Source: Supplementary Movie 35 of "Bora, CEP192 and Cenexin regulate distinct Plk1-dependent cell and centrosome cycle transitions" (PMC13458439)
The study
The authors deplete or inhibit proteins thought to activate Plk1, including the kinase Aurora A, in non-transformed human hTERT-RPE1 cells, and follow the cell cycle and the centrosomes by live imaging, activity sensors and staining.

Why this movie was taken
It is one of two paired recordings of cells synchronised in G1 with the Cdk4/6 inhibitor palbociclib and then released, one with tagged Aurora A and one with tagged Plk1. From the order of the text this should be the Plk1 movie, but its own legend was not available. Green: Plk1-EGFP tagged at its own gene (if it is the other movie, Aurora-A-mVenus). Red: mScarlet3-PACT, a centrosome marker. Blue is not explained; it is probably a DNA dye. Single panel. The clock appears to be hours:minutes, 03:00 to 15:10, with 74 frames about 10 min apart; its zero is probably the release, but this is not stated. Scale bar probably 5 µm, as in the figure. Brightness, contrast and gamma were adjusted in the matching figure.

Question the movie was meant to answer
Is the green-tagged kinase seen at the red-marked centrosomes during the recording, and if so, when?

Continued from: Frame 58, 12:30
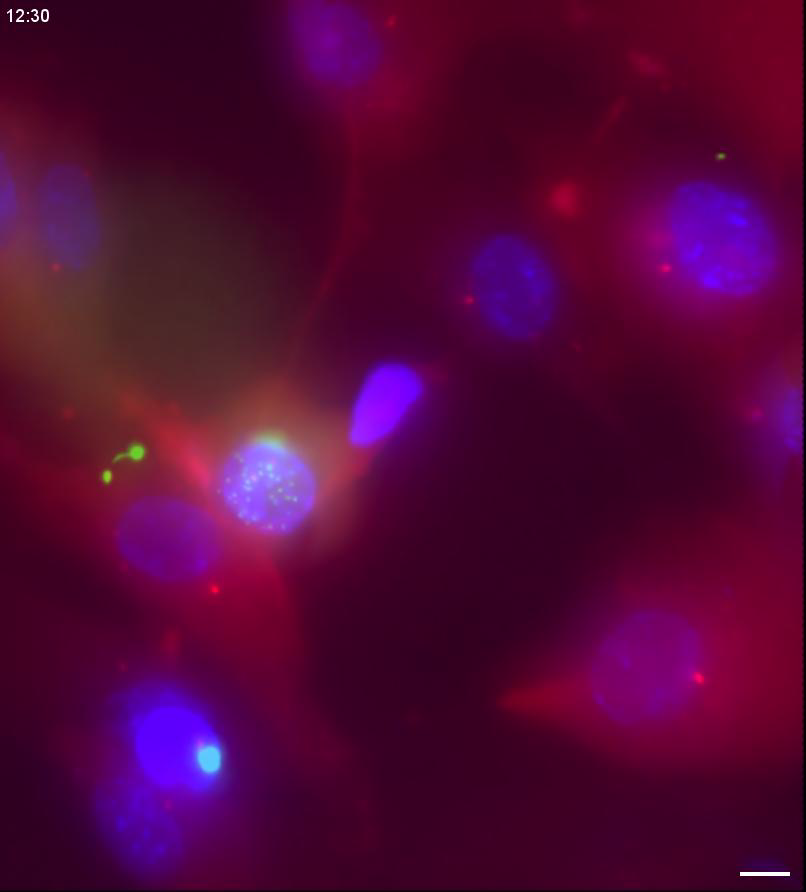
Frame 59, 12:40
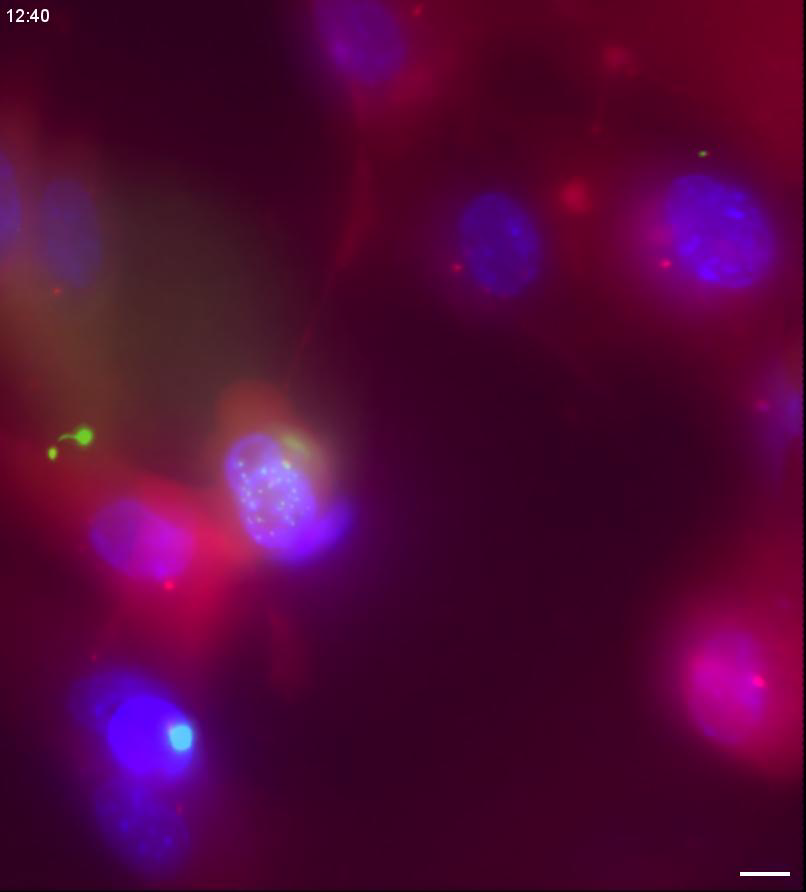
The kinase-positive cell still looks like late G2, with its kinase, taken as Plk1, held on several dozen nuclear dots while the nucleus is deformed from a near circle into an oval about 13 µm long. The nuclear rounding I noted at 12:30 therefore was not sustained mitotic rounding, and no separate chromosomes are visible. One brighter focus at the nuclear rim, beside the kinase-rich cytoplasmic arc, could be a centrosome, but it has no distinct PACT match.

The neighbour with the small, intense nucleus shifts about 15 µm and now presses against, or overlaps, this cell. At 12:30 cytoplasm appeared to link the two, so recoil after lost adhesion may explain both the jump and the squeezed nucleus. That leaves pyknosis or contraction open.

The cell at lower right withdraws its pointed tail and carries its nucleus roughly 8 µm away, as in rear retraction during migration. Its PACT focus, like the other kinase-free cells', still lacks matching kinase.

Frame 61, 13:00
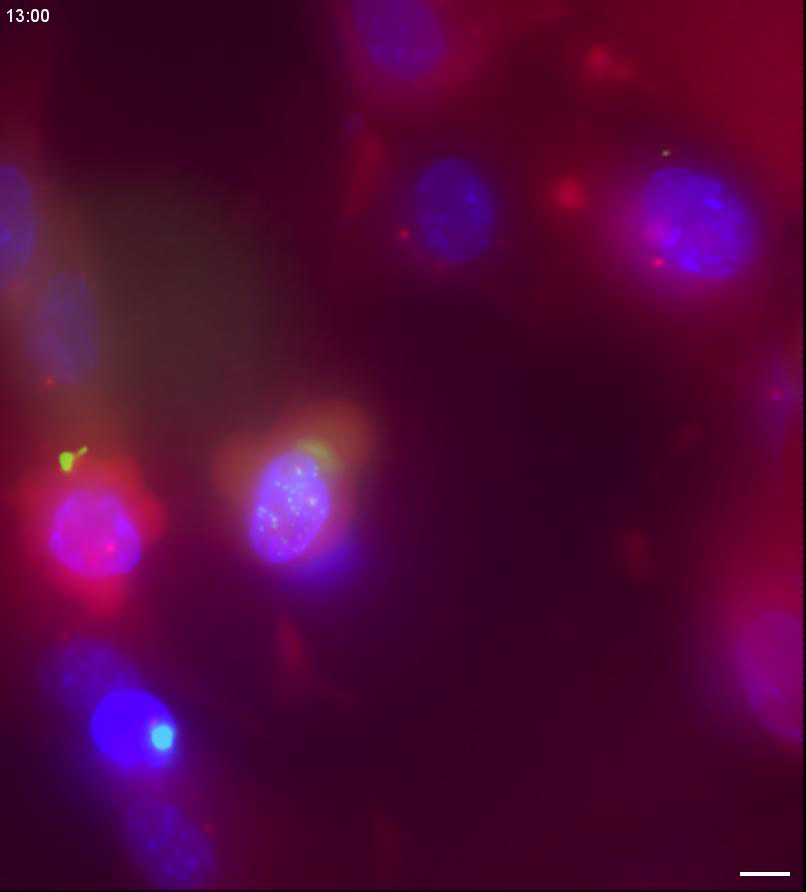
The kinase-positive cell remains in late G2, with its kinase, taken as Plk1, still on many dots inside a smooth, intact nucleus that turns by 13:00. Two brighter foci over this nucleus, about 3.5 µm apart, again stand out from the crowd by combining PACT and kinase signal. They are probably the centrosomes last resolved at 12:10, still carrying kinase, though among so many dots a chance overlap is possible. There is still no sign of chromosome condensation.

This cell also loses its attachments. Its thin upward process persists at 12:50 but is gone by 13:00, and its contact with the cell to its left narrows, then breaks, leaving blunt cytoplasmic lobes. The left-hand cell contracts around a rounder nucleus, and its PACT focus moves over that nucleus without matching kinase. Retraction after lost adhesion, or early damage, therefore fits better than mitotic rounding. The small, intense nucleus beside the kinase-positive cell blurs as it leaves focus, so its fate remains unresolved.

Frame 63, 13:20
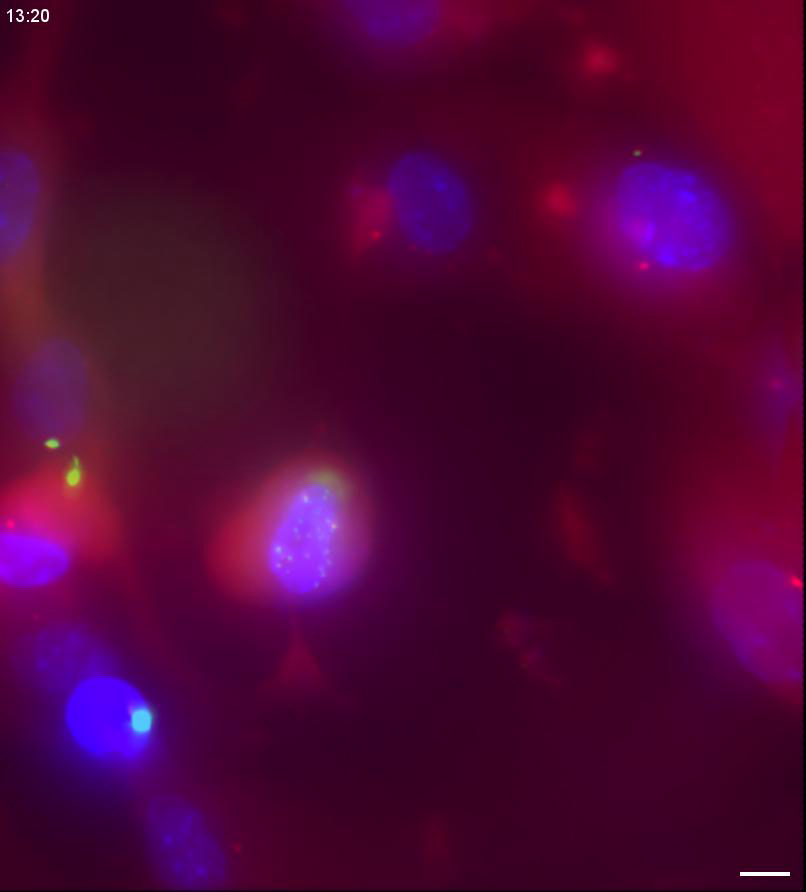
The kinase-positive cell draws its blunt lobes into a more compact body. Its kinase, taken as Plk1, stays on many nuclear dots, some now lying along the edge of a narrower nucleus. This could be rounding toward mitosis or continued retraction; the chromatin is not resolved into chromosomes, so late G2 remains likeliest. The two brighter foci that combine PACT and kinase keep their pairing as the cell turns, about 3.5 to 4 µm apart. Persistence over 20 min makes chance overlap less likely and strengthens the case that the kinase is at the centrosomes, still close together.

The left-hand cell is polarising and moving, so my suggestion of early damage weakens: its nucleus shifts several micrometres and flattens, cytoplasm trails behind, and its kinase-free PACT focus moves off the nucleus. The nearby threaded body stretches by 13:10, then separates into two pieces without PACT, as debris pulled between cells might. The blurred, intensely stained nucleus fades to a faint halo behind the kinase-positive cell, so it has probably moved further out of focus rather than left.

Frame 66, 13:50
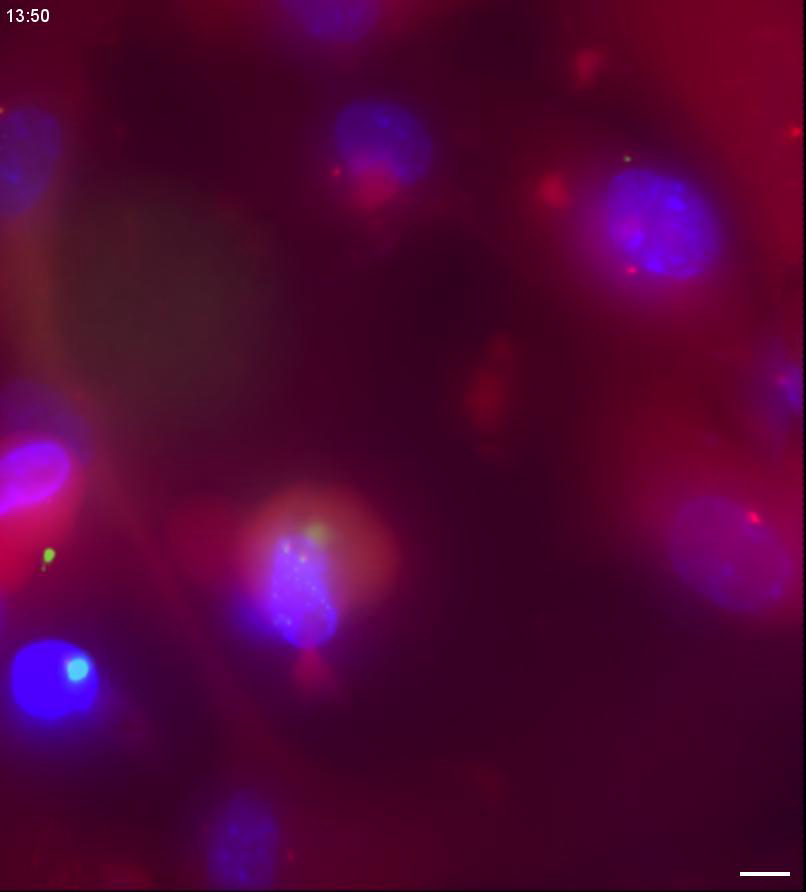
The kinase-positive cell keeps reshaping without entering mitosis. Its left-hand lobe fades by 13:40 while a bulge grows at the opposite end, becoming a broad, blurred dome by 13:50. Its nucleus is displaced about 5 µm toward the remaining triangular foot. Cortical contraction could drive cytoplasm into a bleb as adhesion weakens; mitotic rounding should give a more even sphere. The nucleus stays elongated and smooth, with the kinase, taken as Plk1, still on many dots and no separate chromosomes, so late G2 remains likeliest.

The two brighter foci that combine PACT and kinase approach steadily, from about 4 to 2 µm. As probable centrosomes, they are not separating for a spindle, although nuclear tilt would also shorten this distance. The kinase-channel arc shrinks to a small patch beside them.

A blurred, stained body emerges from the other side of the nucleus by 13:50, probably the out-of-focus neighbour's compact nucleus still lodged against this cell.

The left-hand cell reverses its polarity: its nucleus moves roughly 9 µm and cytoplasm now lies on the other side. Most migrating cells keep PACT foci without matching kinase.

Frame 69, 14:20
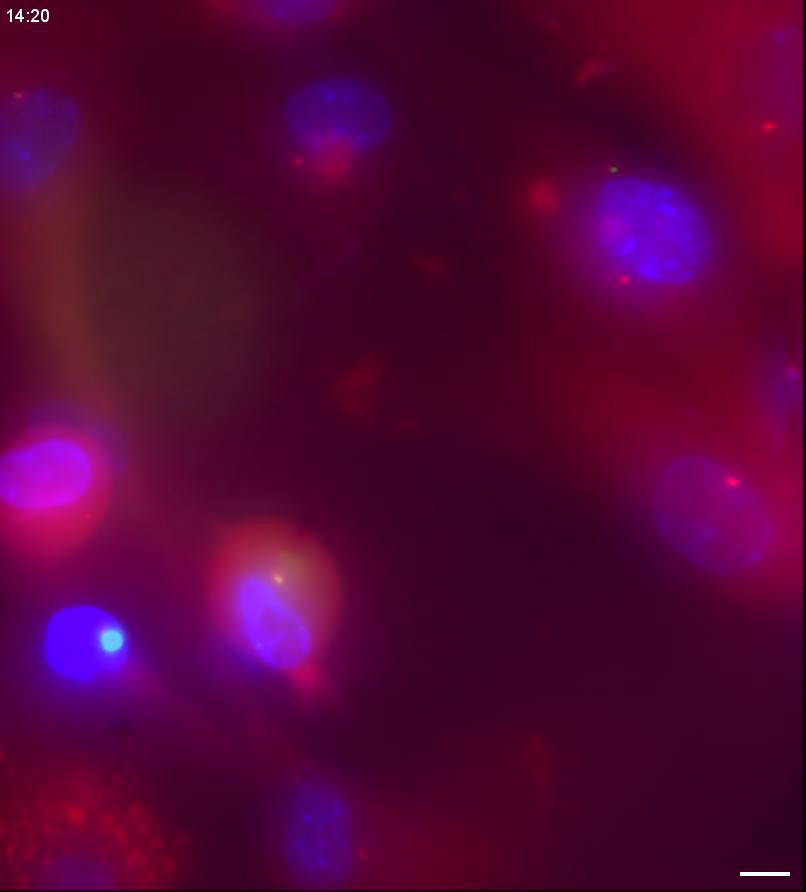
The kinase-positive cell brings its two presumed centrosomes together rather than apart. Its foci combining kinase (taken as Plk1) and PACT close from about 2 µm until they are barely resolvable at 14:20. By then they lie at or just beyond the nuclear rim, which strengthens their identity as centrosomes carrying kinase; tilt could exaggerate the closure.

Its nuclear dots meanwhile fade steadily, from many at 13:50 to few at 14:20, although the nucleus stays smooth and intact. Defocus as the cell thickens is the simplest cause, but kinase may be leaving nascent kinetochores. Either way, nothing here shows progress into mitosis, and my late G2 assignment is less secure.

The broad dome narrows at 14:00, shifts sides by 14:10 and becomes a compact cap by 14:20, supporting dynamic blebbing driven by cortical contraction over mitotic rounding.

At upper left, a cell edging into view carries kinase at its PACT focus by 14:10, fainter at 14:20, so recruitment is not confined to the blebbing cell. A cell arriving below contains scattered PACT-channel granules, too numerous for centrosomes and probably vesicles or reporter aggregates. Other migrating cells keep PACT foci without matching kinase.

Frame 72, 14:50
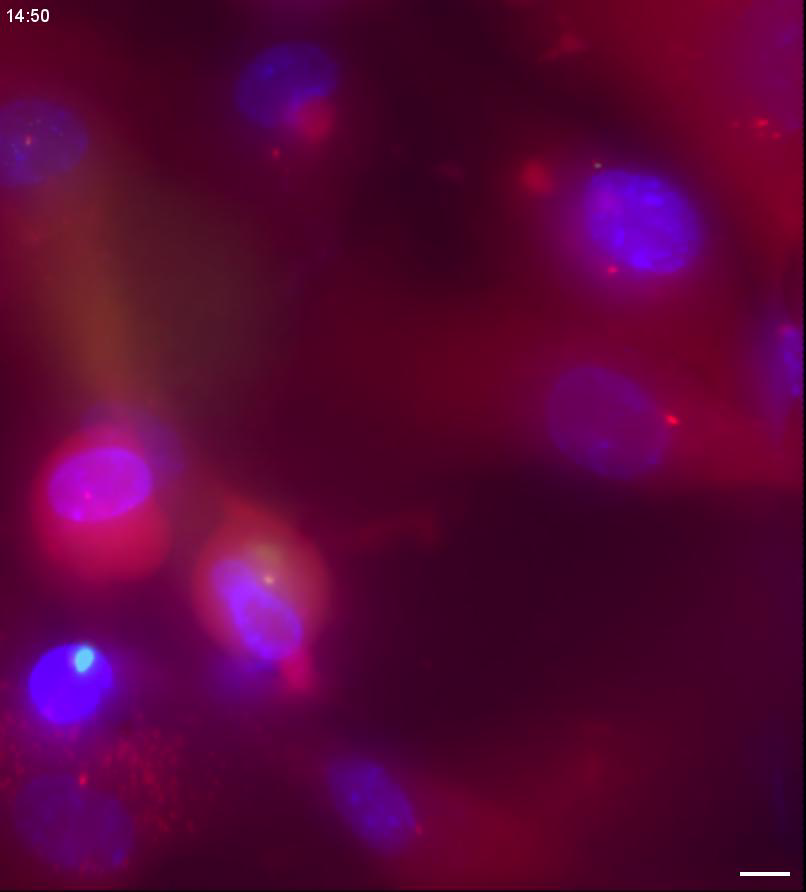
The kinase-positive cell remains in interphase, holding its kinase (taken as Plk1) at centrosomes that stay together. The focus combining kinase and PACT persists as a barely resolvable pair beside the nucleus, within a kinase-channel haze that may be cytoplasmic kinase or simply thicker cytoplasm. Few nuclear dots return and the nucleus stays long and smooth, so neither spindle-pole separation nor chromosome condensation is seen. Its cap no longer changes much, so blebbing has probably eased while a narrow foot still anchors the cell.

The cell re-entering beside it bulges to one side at 14:40, then rounds again by 14:50, suggesting a transient cortical contraction; the PACT focus then seen over its nucleus lacks matching kinase. At right, a migrating cell carries its nucleus about 14 µm while its kinase-free centrosome ends up trailing it. The granule-filled cell shows one brighter PACT focus by its nucleus, probably its centrosome, also kinase-free.

A kinase-channel speck without PACT appears at 14:30 and is gone by 14:50, as drifting debris would.

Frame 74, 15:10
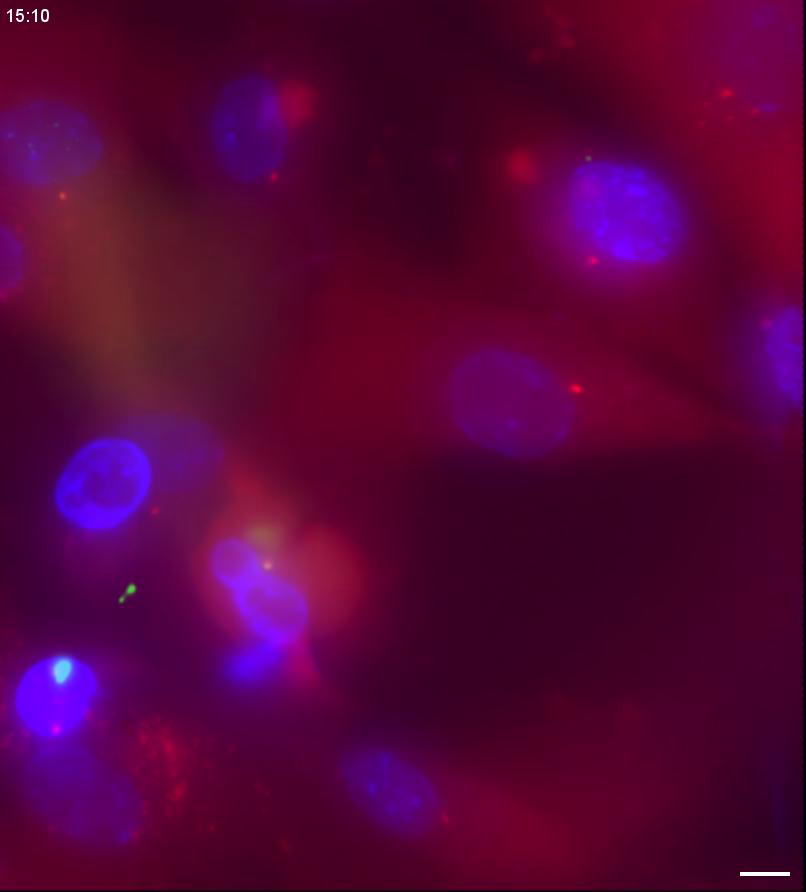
The rounded cell that re-entered beside the kinase-positive one probably dies by losing its membrane barrier. Between 15:00 and 15:10 its diffuse reporter signal almost vanishes, while its presumed DNA signal brightens around the nuclear rim, consistent with leakage of soluble protein and dye entry. Its earlier bulging may therefore have been a prelude to death.

The kinase-positive cell grows a broad side bleb by 15:10, so my view that blebbing had eased was wrong. Its nucleus pinches into unequal lobes, probably under contractile force. With no spindle or separated chromosomes, this is not division. The focus combining kinase (taken as Plk1) and PACT stays at the notch. A separate stained body comes nearer focus at its base, probably the neighbour's compact nucleus rather than a piece of this one.

At upper left, the other kinase-positive cell keeps kinase at its PACT focus as this moves from over the nucleus at 14:50 to just outside it by 15:10. Fine kinase dots grow clearer in its intact nucleus, so it is probably a G2 cell, though focus could contribute to the dots. The migrating cell at right keeps a kinase-free centrosome. The bright kinase-channel speck lacks PACT and is probably debris.

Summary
Centrosomes recruit Plk1 before mitosis to mature and build a spindle; in other work, Plk1 reaches centrosomes in S phase and kinetochores in G2, and Aurora A–Bora activates it (PMC4462105). Here, taking the tagged kinase as Plk1, the in-focus cells at 03:00 keep smooth interphase nuclei and PACT foci without clear kinase. One cell gains centrosomal kinase gradually, distinct by about 04:20 to 04:50; a second follows at about 05:20. The first gains nuclear dots only later (06:20–08:00), so centrosomal recruitment probably comes first; the dots are probably nascent kinetochores in G2.

The best-followed kinase-positive cell keeps nuclear dots for hours while migrating and contracting. Its two PACT-marked foci hold kinase from about 06:00 to 12:10, are hidden among crowded dots until about 13:00, then are seen again to the end. They spread to about 7 µm by 09:50 but return together. The dots fade by 14:20, and by 15:10 the cell blebs and its nucleus is lobed. I saw no spindle or separated chromosomes. Most other migrating cells stay kinase-free at centrosomes, and at least two cells probably die.

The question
Yes, in some cells and before any mitosis. Foci lack clear kinase at 03:00; it becomes detectable in one cell by about 04:20–04:50, in a second by 05:20, and in cells entering later (by 05:50, and again at 14:10–15:10). Once acquired it persists for hours: in one cell it moves with PACT while other nuclear dots carry no PACT; in the lower cell it is lost only when that cell seems to fail. Kinase rises while PACT signal falls, and at 11:40 a neighbour's kinase-free PACT pair overlies the same nucleus as a kinase-positive pair, so bleed-through is unlikely. Recruitment therefore occurs in intact-nucleus interphase cells, probably S or G2. In the paired recording, probably of Aurora A, PACT foci show no clear matching signal from 03:00 to 05:30, but it is shorter and noisier. Stage assignment remains open because the cell cycle is unmarked, the clock's zero is unstated, focus varies, no mitosis is seen, and the nuclear dots favour Plk1 without proving it.

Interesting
First, centrosomal kinase precedes nuclear dots by about two hours in one cell, suggesting that centrosomes acquire Plk1 before kinetochores, as reported elsewhere. Confidence is moderate, given one cell and changing focus. Imaging z-stacks with a CENP marker and PCNA would test the order and the dots' identity.

Second, one cell carries kinase for about nine hours (roughly 05:50–15:10) without visible mitosis, then blebs and its nucleus lobes. In other work Plk1 activity appears about 5 h before mitosis (PMC4462105), so this is probably a prolonged G2, from checkpoint arrest or light or drug stress. I am fairly confident of the delay, not its cause. Lower light exposure, unlabelled controls, a Cdk activity sensor and p21 or γH2AX staining would separate these.

Third, paired PACT foci separate and rejoin whether or not they carry kinase: up to about 10 µm in a kinase-positive cell, and from about 3 to 6 µm by 10:40 in a kinase-free one. Transient centriole splitting is known in interphase RPE cells (PMC5918241), so spacing reports loose cohesion rather than Plk1 recruitment. Confidence is moderate, because projection alters spacing. Three-dimensional tracking with centrin and rootletin, with Plk1 or microtubules inhibited, would test this.

